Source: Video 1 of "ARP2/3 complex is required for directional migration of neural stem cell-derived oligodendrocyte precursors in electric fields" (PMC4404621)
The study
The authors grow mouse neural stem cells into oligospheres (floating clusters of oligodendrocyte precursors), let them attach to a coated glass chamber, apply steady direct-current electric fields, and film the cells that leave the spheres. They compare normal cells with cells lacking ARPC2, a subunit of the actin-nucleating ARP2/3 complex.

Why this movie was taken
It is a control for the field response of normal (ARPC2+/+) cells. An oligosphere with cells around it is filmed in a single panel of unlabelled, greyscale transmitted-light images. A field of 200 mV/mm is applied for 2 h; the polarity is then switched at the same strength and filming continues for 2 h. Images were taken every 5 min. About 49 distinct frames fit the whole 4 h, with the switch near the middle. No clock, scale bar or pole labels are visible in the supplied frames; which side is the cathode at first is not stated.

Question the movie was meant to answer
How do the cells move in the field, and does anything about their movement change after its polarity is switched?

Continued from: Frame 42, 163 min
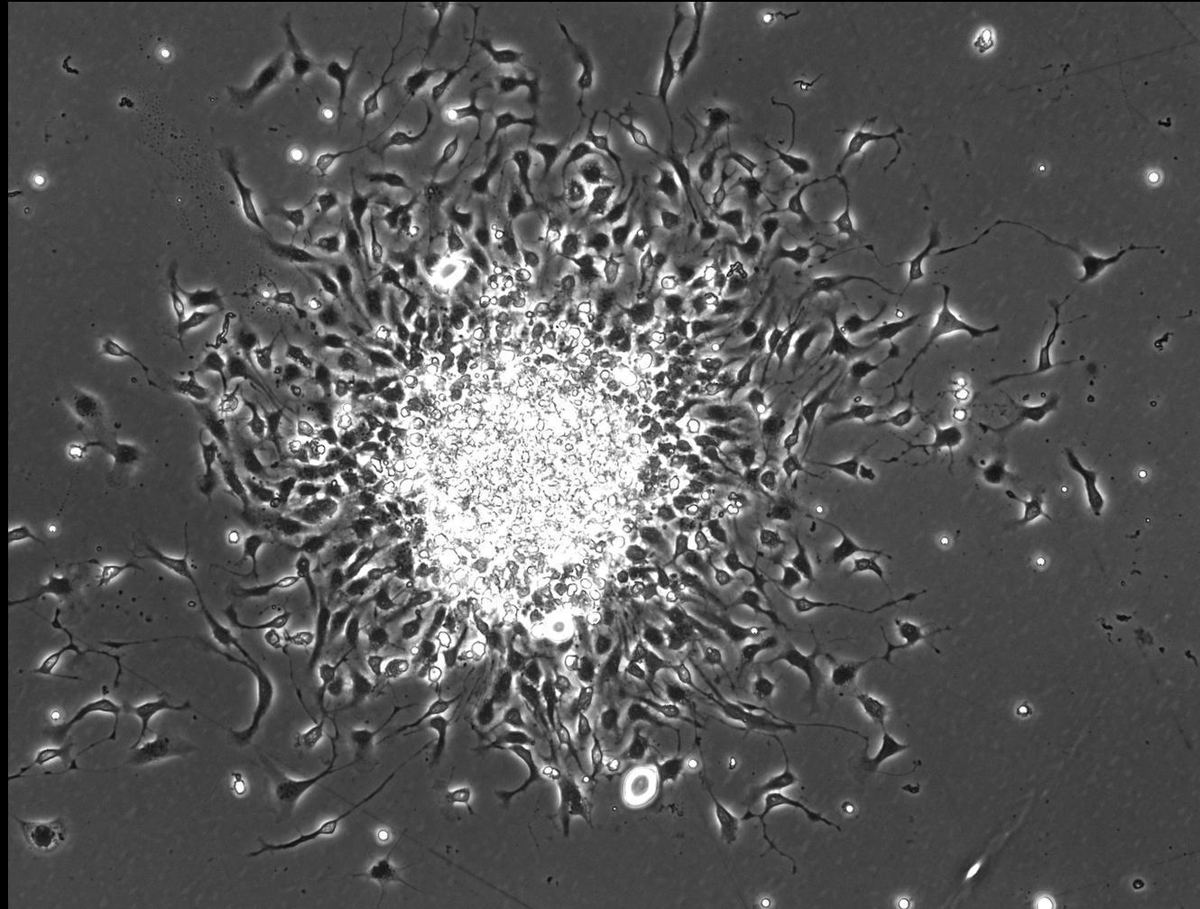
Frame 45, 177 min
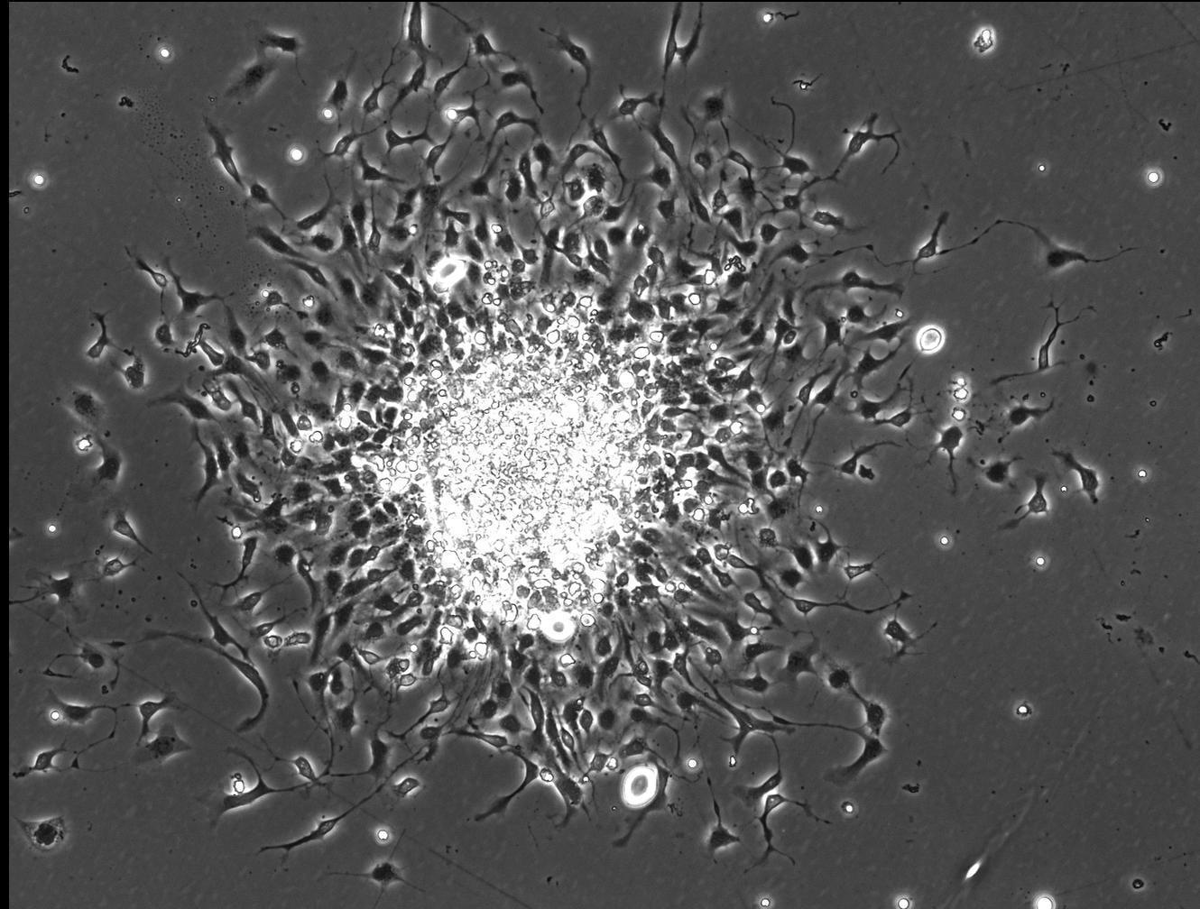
The precursors consolidate the reversal, and the flank facing the new cathode still leads. One halo cell there detaches from its neighbours and crawls more than a soma length into open space, while two others at the margin advance outward, on slanted paths. Below the sphere, a compact cell moves sideways along the same heading rather than radially, as field guidance predicts but dispersal does not.

On the first cathode flank, the leading cell gains about another soma length inward, its old front now a thin tail. Its persistence suggests that the new polarity is stable, probably maintained by actin assembly at the end nearest the sphere. Several neighbours shorten or change shape with little displacement.

The branched cell that had barely moved rounds into a refractile sphere between 163 and 172 min and stays near its site. It keeps one thin process toward the sphere, so it has not detached, and by 172 min a band crosses its middle that resembles a metaphase plate. Mitotic rounding is therefore more likely than early death, although no division is visible yet. Re-aiming remains uneven: another bipolar cell across the beaded process holds its place.

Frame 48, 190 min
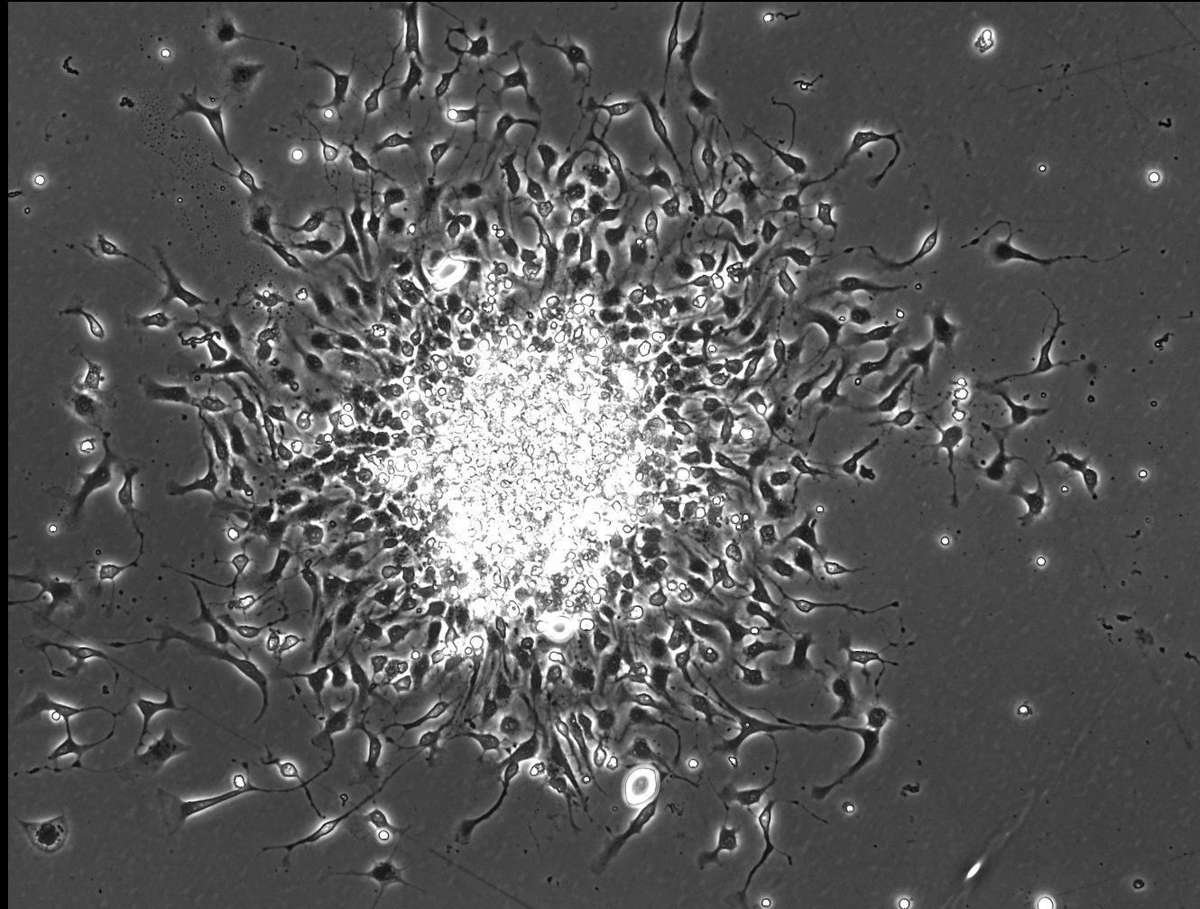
The refractile precursor on the first cathode flank divides, confirming that its rounding was mitotic. By 181 min cytokinesis has produced two joined, refractile daughters, and the inner one keeps the process that pointed toward the sphere. By 190 min two flattened cells with short processes occupy the site, so adhesion and spreading resume within about 10 min. Mitotic remodelling of the cortex and adhesions probably explains why this cell did not migrate meanwhile.

Around it, the precursors sustain the reversed heading. The leading cell crawls another soma length or more inward, its old front still a thin outward tail, and a cell lower on this flank also shifts toward the sphere. On the opposite flank, one refractile cell beyond the halo moves about a soma length or more the same way. Lower down, another spreads a broad front on the outward side, probably driven by branched actin.

Some cells follow other cues. A spindle beyond the halo on the opposite flank crawls mainly across the axis, trailing a thin process. Several outer cells only elongate or shorten with little net displacement, and outgrowth below the sphere remains slanted, so field guidance still competes with dispersal.

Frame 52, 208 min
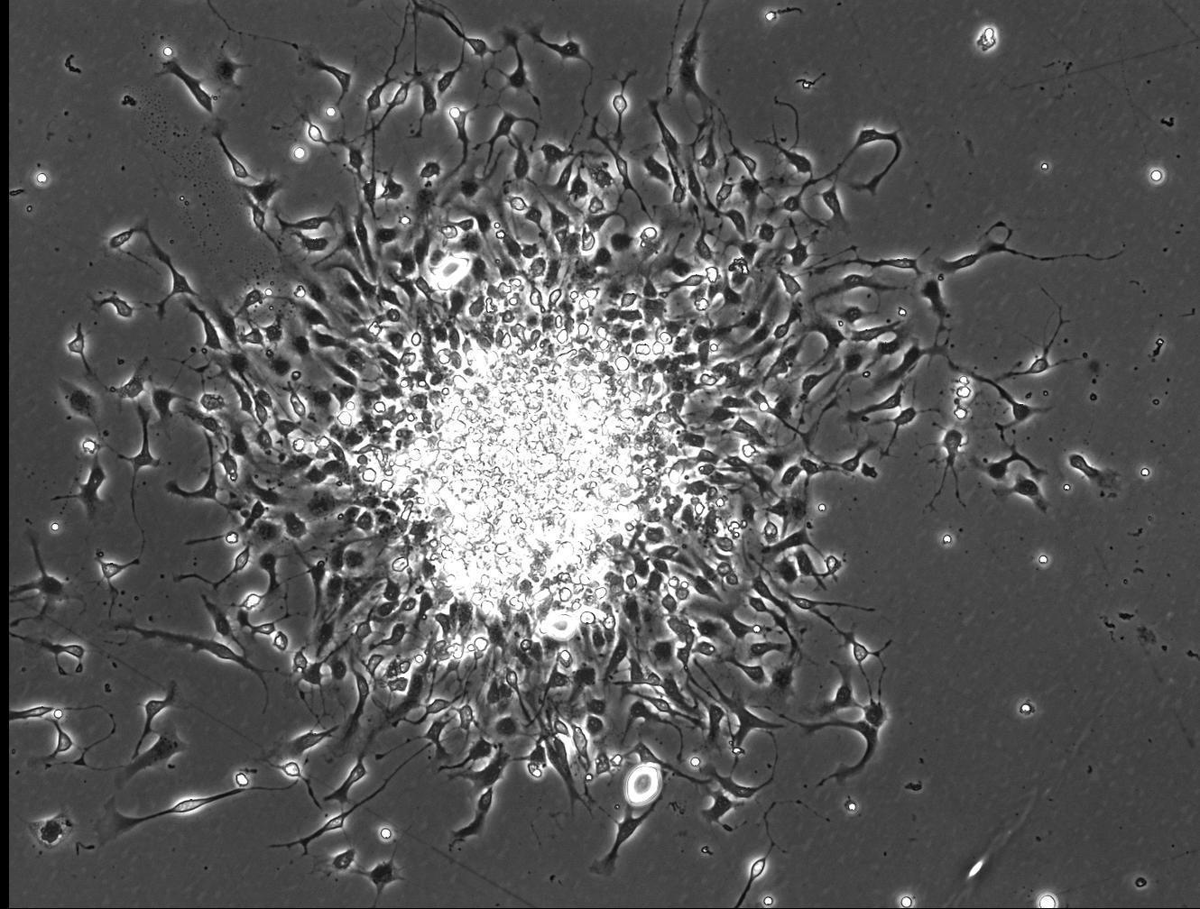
The precursors sustain the reversed heading, now more by stretching fronts along it than by uniformly carrying their somata forward. The clearest case is on the opposite flank, low down: the cell that had spread a broad front pushes it more than a soma length farther out, while a thin tail still reaches back toward the halo. Above it, a long halo-edge cell also extends its front outward, and a compact neighbour becomes elongated the same way.

On the formerly favoured flank, the leading cell's soma advances only slightly, but by 204 min its inward process nearly reaches the halo while the old tail stays attached. Protrusion is probably outpacing rear release. A spindle ahead of it moves inward, and a branched cell lengthens its inward process, perhaps guided partly by contact.

One opposite-flank cell instead shifts its soma along its process, mostly across the axis, and a curved cell below the sphere barely moves. Existing adhesions probably still limit the response.

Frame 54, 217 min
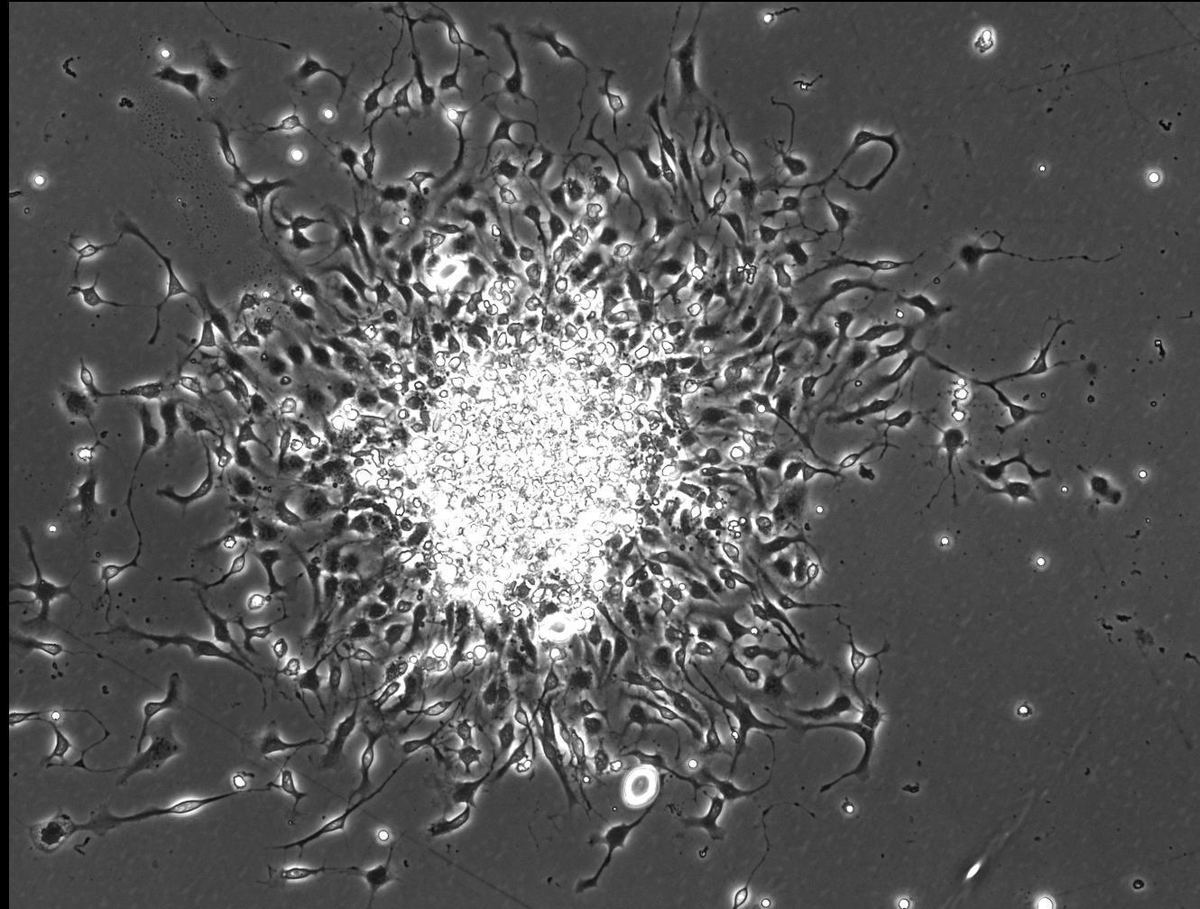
The precursors keep to the reversed heading, and several somata now catch up with fronts built earlier. On the formerly favoured flank, the leading cell's long inward process shortens while its soma moves about one soma length toward the halo; its thin outward tail stays attached. Actomyosin contraction against adhesions near the front probably pulls the cell body in, completing a protrude-then-translocate cycle. The spindle ahead of it swings toward the crowd.

On the opposite flank, two isolated cells move outward, one by more than a soma length. Lower down, the long cell's soma stays almost still while its broad front advances steadily to a rounded, granular neighbour, so protrusion and soma movement remain separable. Below the sphere, a compact cell crawls sideways by about two soma lengths, trailing a process, which radial dispersal would not predict.

Other cells still follow local cues: one lower spindle moves mainly outward, an opposite-flank cell keeps sliding across the axis, and an outlying cell on the formerly favoured flank contracts with little inward progress.

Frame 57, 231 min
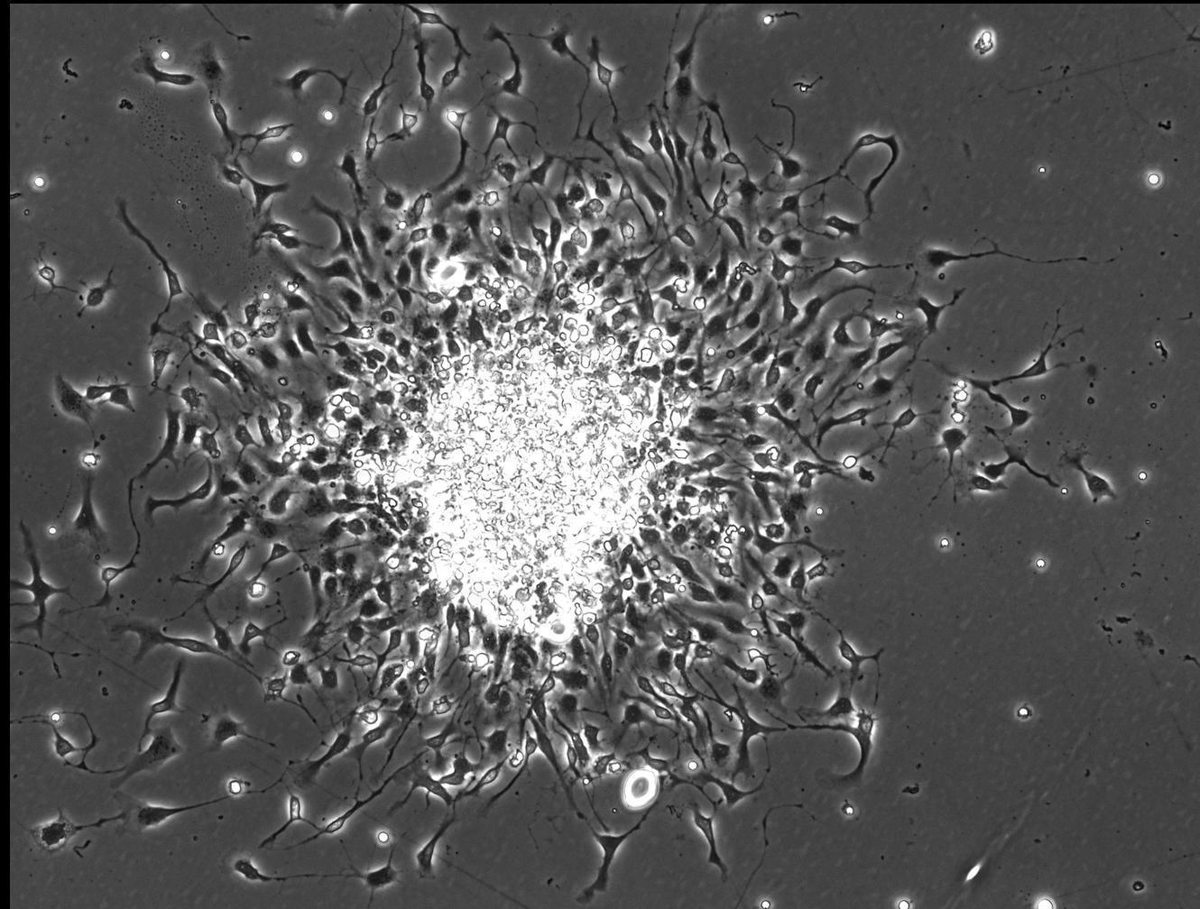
The precursors sustain the reversed heading, and cells that had stretched ahead now bring up their bodies. Low on the opposite flank, the long cell's soma, stalled until about 222 min, advances roughly a soma length by 226 min. Its old front, in contact with the granular neighbour, thins to a strand, while a fresh broad front spreads beside the soma. Contact may have made it give up that front, as oligodendrocyte precursors in the brain withdraw filopodia that touch (PMC5903643). On the first cathode flank, the leading cell moves another soma length or more toward the halo, but its outward tail ends where it did, so the tail is stretched rather than withdrawn. Actomyosin pulling against front adhesions probably moves both somata; in the leading cell the rear adhesions still hold.

On the opposite flank, a halo-edge cell moves steadily outward by about two soma lengths, as does the compact cell below the sphere, sideways and trailing a thin process. The contracted outlying cell respreads and extends a process inward, so its contraction was transient and may have preceded repolarisation.

Some neighbours hold their places, and below the sphere others still extend or move radially. About 110 min after the switch, field guidance therefore persists alongside dispersal without replacing it.

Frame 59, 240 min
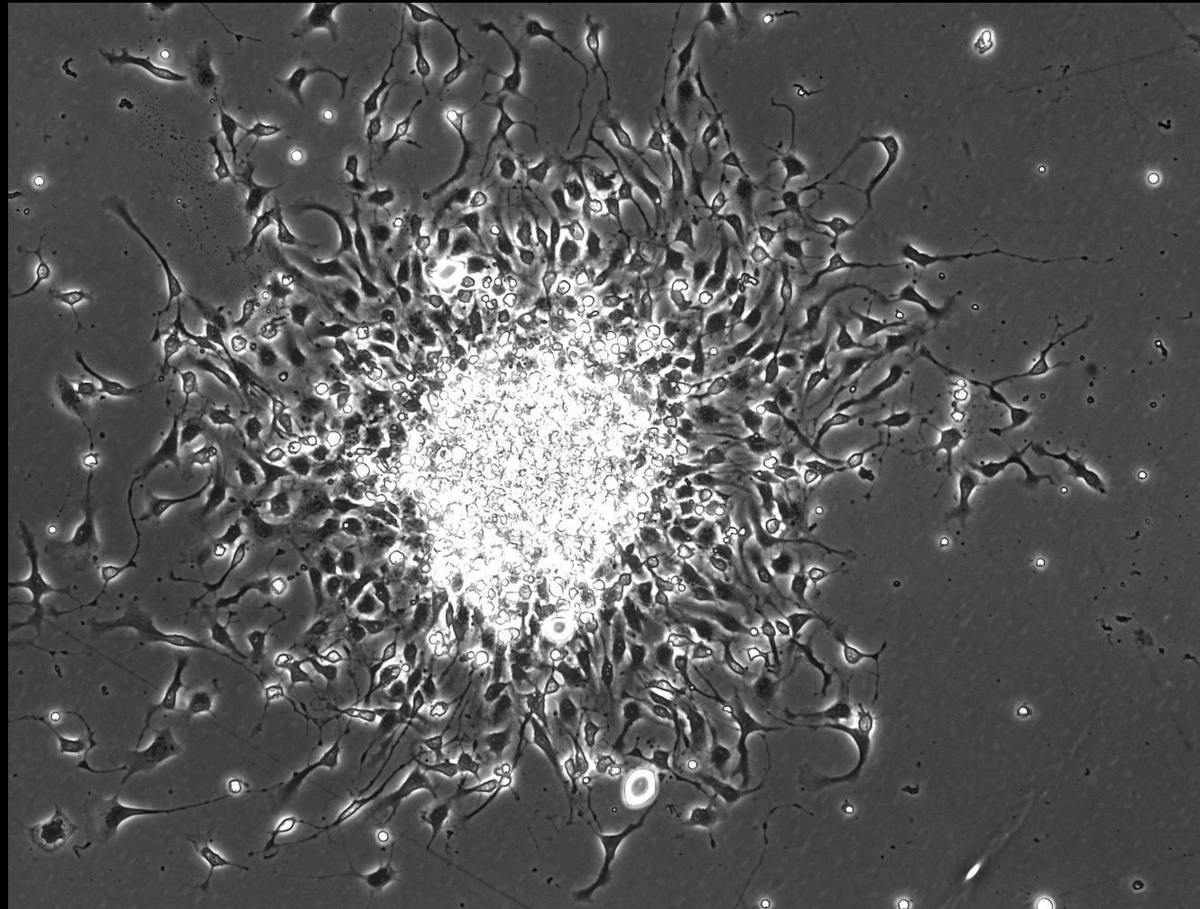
The precursors end the film still crawling on the reversed heading, about 2 h after the switch, with no sign of the halo-wide bias fading. Low on the opposite flank, the long cell carries its soma outward about another length behind its new front, while its thin tail still reaches back toward the halo. Below the sphere, the compact cell loses most of its trailing process by 235 min and advances again as a short, branched cell. Rear adhesions have probably failed, letting actomyosin pull the tail in.

On the first cathode flank, the leading cell gains roughly a soma length inward while its outward tail still ends about where it did, so the tail is stretched further. The outlying cell that had respread lengthens inward with little soma movement, protruding before it translocates.

One radial spindle below the sphere withdraws its outward process, yet a neighbour stays put. The two biases therefore still coexist: the field shifts the halo as a whole within minutes, but individual cells re-aim one at a time, over tens of minutes, and some not at all.

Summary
Oligodendrocyte precursors leave the sphere by attaching to the substrate, extending processes and pulling their somata along. At 0 min they spread on all sides. By 27 min many had withdrawn long processes, and a weak shift toward the cathode-facing flank was already present. Through 100 min this heading persisted: cells on the cathode-facing flank crawled away from the sphere, while some on the opposite flank crawled toward it. The field was then reversed. The halo's average motion toward the old cathode fell in the first 5 min and pointed to the new one in the next. The leading cell turned back after about 10 to 15 min, and by 163 min cells on both flanks were taking the reversed heading, which many still held at 240 min. Advance was often stepwise: a front extended and the soma caught up, while tails released late or not at all. The field probably biases where actin builds fronts and contractility retracts rears, but no molecule was visible. Crowding, neighbour contact and old adhesions probably explain why radial outgrowth persisted and cells turned at different times.

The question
The movie answers it clearly for direction. Cards before each half give the polarity, and the cells followed the cathode both times. Averaged over the halo, motion pointed to the first cathode in all 24 intervals before the switch and to the new cathode in all 23 that began with the first image after it. The 77 and 163 min frames show the change, and those at 208 and 240 min show that it lasted. In the companion field-free film, normal cells moved outward on opposite flanks, and the halo's small net motion along the same axis kept no single direction, so dispersal alone does not explain this. The switch card takes up file frames, not filming: at 5 min per image, the image labelled 136 min comes about 5 min after the switch. Without scale or single-cell tracks, speed and the responding fraction remain unmeasured. This film cannot test ARPC2; in the companion film of ARPC2-lacking cells in a field, the halo spread outward with almost no net shift, but that sphere is larger and denser.

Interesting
1. The leading cell reversed toward its surviving beaded tail, and its old front later became a long tail whose end stayed put. Existing adhesions may speed re-aiming by swapping front and rear. The swap is clear, the mechanism a guess. Cutting the tail by laser before switching, with labelled paxillin and actin, would test it.

2. One precursor rounded at 163 to 172 min, divided by 181 min and respread by 190 min, keeping a process toward the sphere throughout rounding. Mitosis may briefly suspend the field response, and daughters may need to rebuild polarity or may inherit it through that process. The division is near certain; the suspension rests on one cell. Tracking many divisions and daughters with and without a field would test it.

3. The halo's average motion changed within minutes, yet some cells turned late or ignored the bias, and cells on the flank facing the new cathode gained speed before those on the other stopped. Cells whose outward bias agrees with the field may respond at once, while the rest must first dismantle an old front. The order is measured, its cause uncertain. Sparse cultures tracked with PDGFRα or O4 staining, plus brief myosin inhibition at the switch, would separate crowding, cell state and contraction.

